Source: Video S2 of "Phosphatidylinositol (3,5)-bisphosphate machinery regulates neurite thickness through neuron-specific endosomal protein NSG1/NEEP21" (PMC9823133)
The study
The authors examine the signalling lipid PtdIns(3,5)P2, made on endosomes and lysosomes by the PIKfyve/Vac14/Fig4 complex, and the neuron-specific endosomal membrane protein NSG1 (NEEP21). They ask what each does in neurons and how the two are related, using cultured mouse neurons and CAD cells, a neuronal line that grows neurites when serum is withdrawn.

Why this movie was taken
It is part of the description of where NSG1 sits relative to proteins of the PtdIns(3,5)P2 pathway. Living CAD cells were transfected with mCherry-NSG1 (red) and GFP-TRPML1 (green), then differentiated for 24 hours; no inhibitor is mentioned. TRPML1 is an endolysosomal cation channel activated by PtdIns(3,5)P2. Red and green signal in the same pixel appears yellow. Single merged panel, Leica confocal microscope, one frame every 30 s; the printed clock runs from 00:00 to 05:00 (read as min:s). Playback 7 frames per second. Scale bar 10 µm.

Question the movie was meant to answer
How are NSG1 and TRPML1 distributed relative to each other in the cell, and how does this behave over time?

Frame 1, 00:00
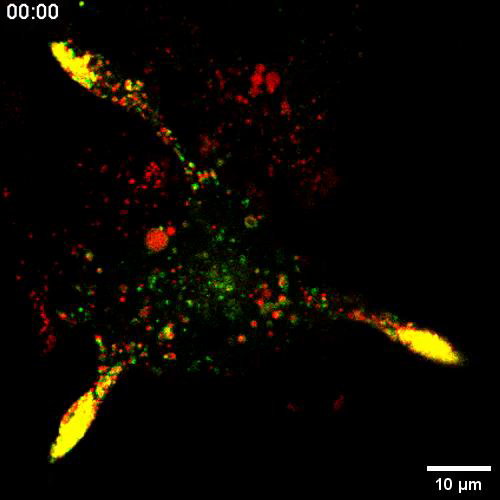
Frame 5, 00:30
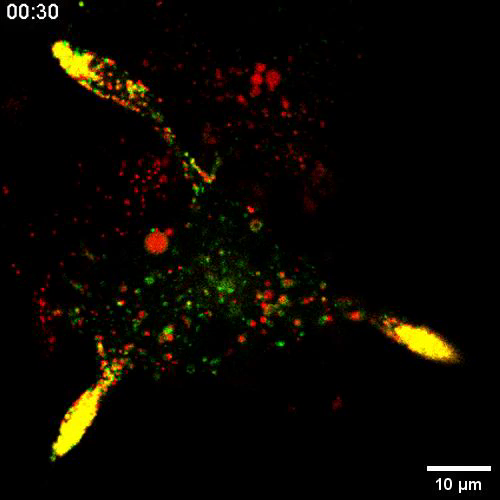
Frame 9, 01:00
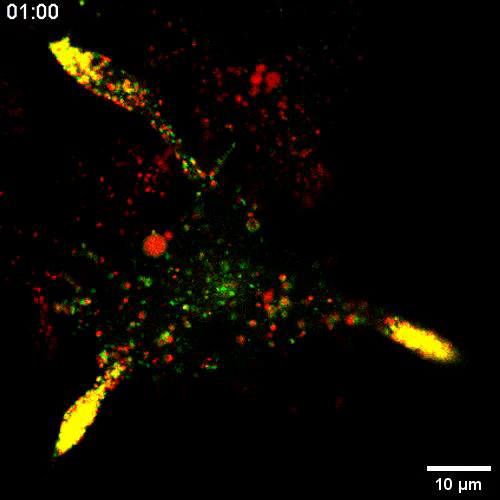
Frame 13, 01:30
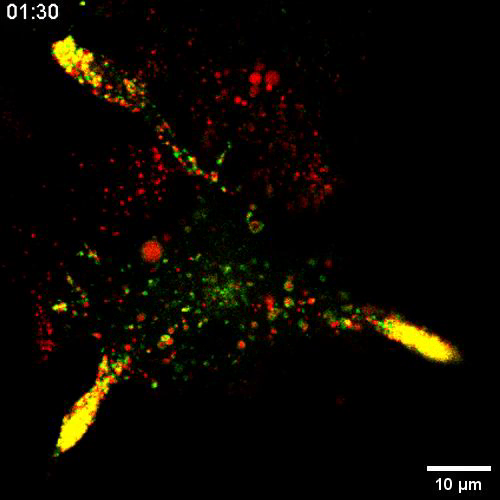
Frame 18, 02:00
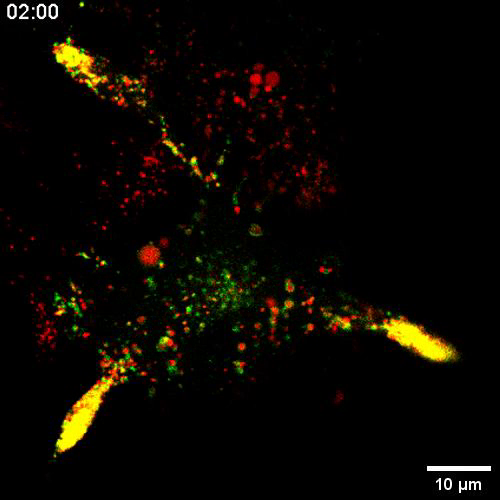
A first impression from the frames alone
Cell-body endolysosomes of all sizes shift together away from the upper process while neighbours stay still. Seen: the filled NSG1 body, the central TRPML1 cluster, the long-lived mixed cluster and the ringed vesicle all move the same general way by about 2.5-5 µm in 5 min. The group of large NSG1 bodies in the neighbour stays put, so stage drift is excluded. The bend of the upper process also moves little, so the stretch between it and the cell body lengthens. Inference: the cell body may be translocating or spreading toward the side between its lower and right processes, carrying organelles in bulk. If so, part of the apparent vesicle motion is cell motion and should be subtracted before measuring transport.

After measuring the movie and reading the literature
Vesicles drift together within one neuron-like cell body
In five minutes the vesicles in one cell's body moved about 3 µm in a shared, fan-shaped drift while an adjoining cell stayed almost still and two of its three processes drew inward, so the cell body itself was probably moving or spreading, though its outline was not imaged.

The test that would settle this, a membrane or nuclear marker, is absent from the movie. What follows is one cell, 11 images and one usable neighbour.

The drift is real. The filled NSG1 body moves 5.2 µm, the central TRPML1 cluster 3.3 µm and the ringed vesicle about 3 µm, all downward. Without choosing landmarks, correlation gives 2.6 ± 0.3 µm in green and 2.3 ± 0.2 in red per 5 min. Alternating the time direction abolishes it and an imposed drift is recovered; both halves of the movie show it. The upper-right neighbour moves under 1 µm, slightly upward, so stage drift is not the cause. The other two neighbours correlate too poorly to count.

"Together" needs correcting. The left of the body moves down-left, the right down-right, and material near the right process hardly moves: a fan, not a rigid shift. The first reader also missed that two of three process tips move inward, the lower by 2.5-3.2 µm and the right by 1.8-2.4 µm at every threshold tried, while the upper tip stays put. Vesicles advance 6-8 µm into the left and middle of the lower edge but not into its right third, which speaks against advance along the whole side.

The best reading is that the cell body is translocating and spreading, mainly toward the lower left, with its vesicles carried along (about 75%). The filled body carries green well above the neighbour's bleed-through and so belongs to this cell. Sharpness changes in body and neighbour alike and does not follow the drift, so a shared focus change is not the driver; tilt or flattening of this cell alone, or flow inside a fixed outline, remains possible. The cause is untested.

None of the five other movies opened shows a comparable shift, but the matched DMSO control S5 is imprecise. The event cannot be tied to NSG1, TRPML1 or PtdIns(3,5)P2.

The paper uses this movie for colocalization; the passages and figures checked report no soma displacement. Somal translocation under process tension is well known, as are soma-initiated waves that retract neurites and bulk organelle movement in growing axons. What remains is one example and a practical caution: about 0.5 µm/min of apparent vesicle motion in this soma is shared, and a local rather than rigid correction is needed before transport is measured. Same-pixel colocalization should be unaffected (inference).

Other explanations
1. Stage drift as sole cause: excluded, <2%; the usable neighbour moves slightly the other way and parts of this cell move in different directions.
2. Focus or tilt change: about 8%. Sharpness rises and falls together in body and neighbour red (peak about 1:30-3:00) while the drift keeps one direction, so a shared focus change happened but does not track it. A tilt or flattening of this cell alone remains possible: spots rise from 77 to 84-94 and total signal 7-9%.
3. Cytoplasmic flow or coordinated organelle transport inside a fixed outline: about 15%. The large body and diffuse signal argue against independent motor transport, but flow into an existing lamella is not excluded.
4. Net random vesicle motion: <1%; two channels, both halves of the movie and the alternating-sign control.

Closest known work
Nearest opened: PMC7490296 (passages), review: leading-process tension, reduced soma adhesion and actomyosin move the soma. Same: soma moving relative to its processes. Differs: migrating neurons with a leading process.
PMC11790904 (passages): membrane tension triggers rear contraction and somal translocation. Same kind of movement; mechanism untested here.
PMC13538037 (passages): soma-initiated actin waves retract neurites before one extends. Same: retraction of several processes together. Differs: unpolarized cortical neurons; soma displacement not found in the passages read.
PMC5544698 (passages): bulk movement of microtubules and docked mitochondria in growing axons, 13-24 µm/h; here about 30 µm/h in a soma.
PMC6423175 (passages): software for soma and organelle motility; method only.
PMC5585371: title and opening only.
Left as new: only this one CAD-cell example and its fan-shaped organelle field.

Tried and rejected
Rigid translation: rejected, vectors diverge. A linear field explains only 42% (x) and 37% (y) of tile variance, so residual transport after subtraction was not quantified. Tracking the left neighbours: scores too low. Green-column extent as an edge: too noisy. Filled body in a neighbouring cell: rejected by green/red ratio. Focus change as driver: sharpness does not follow the drift. S5 as a negative control: still imprecise after repeat.

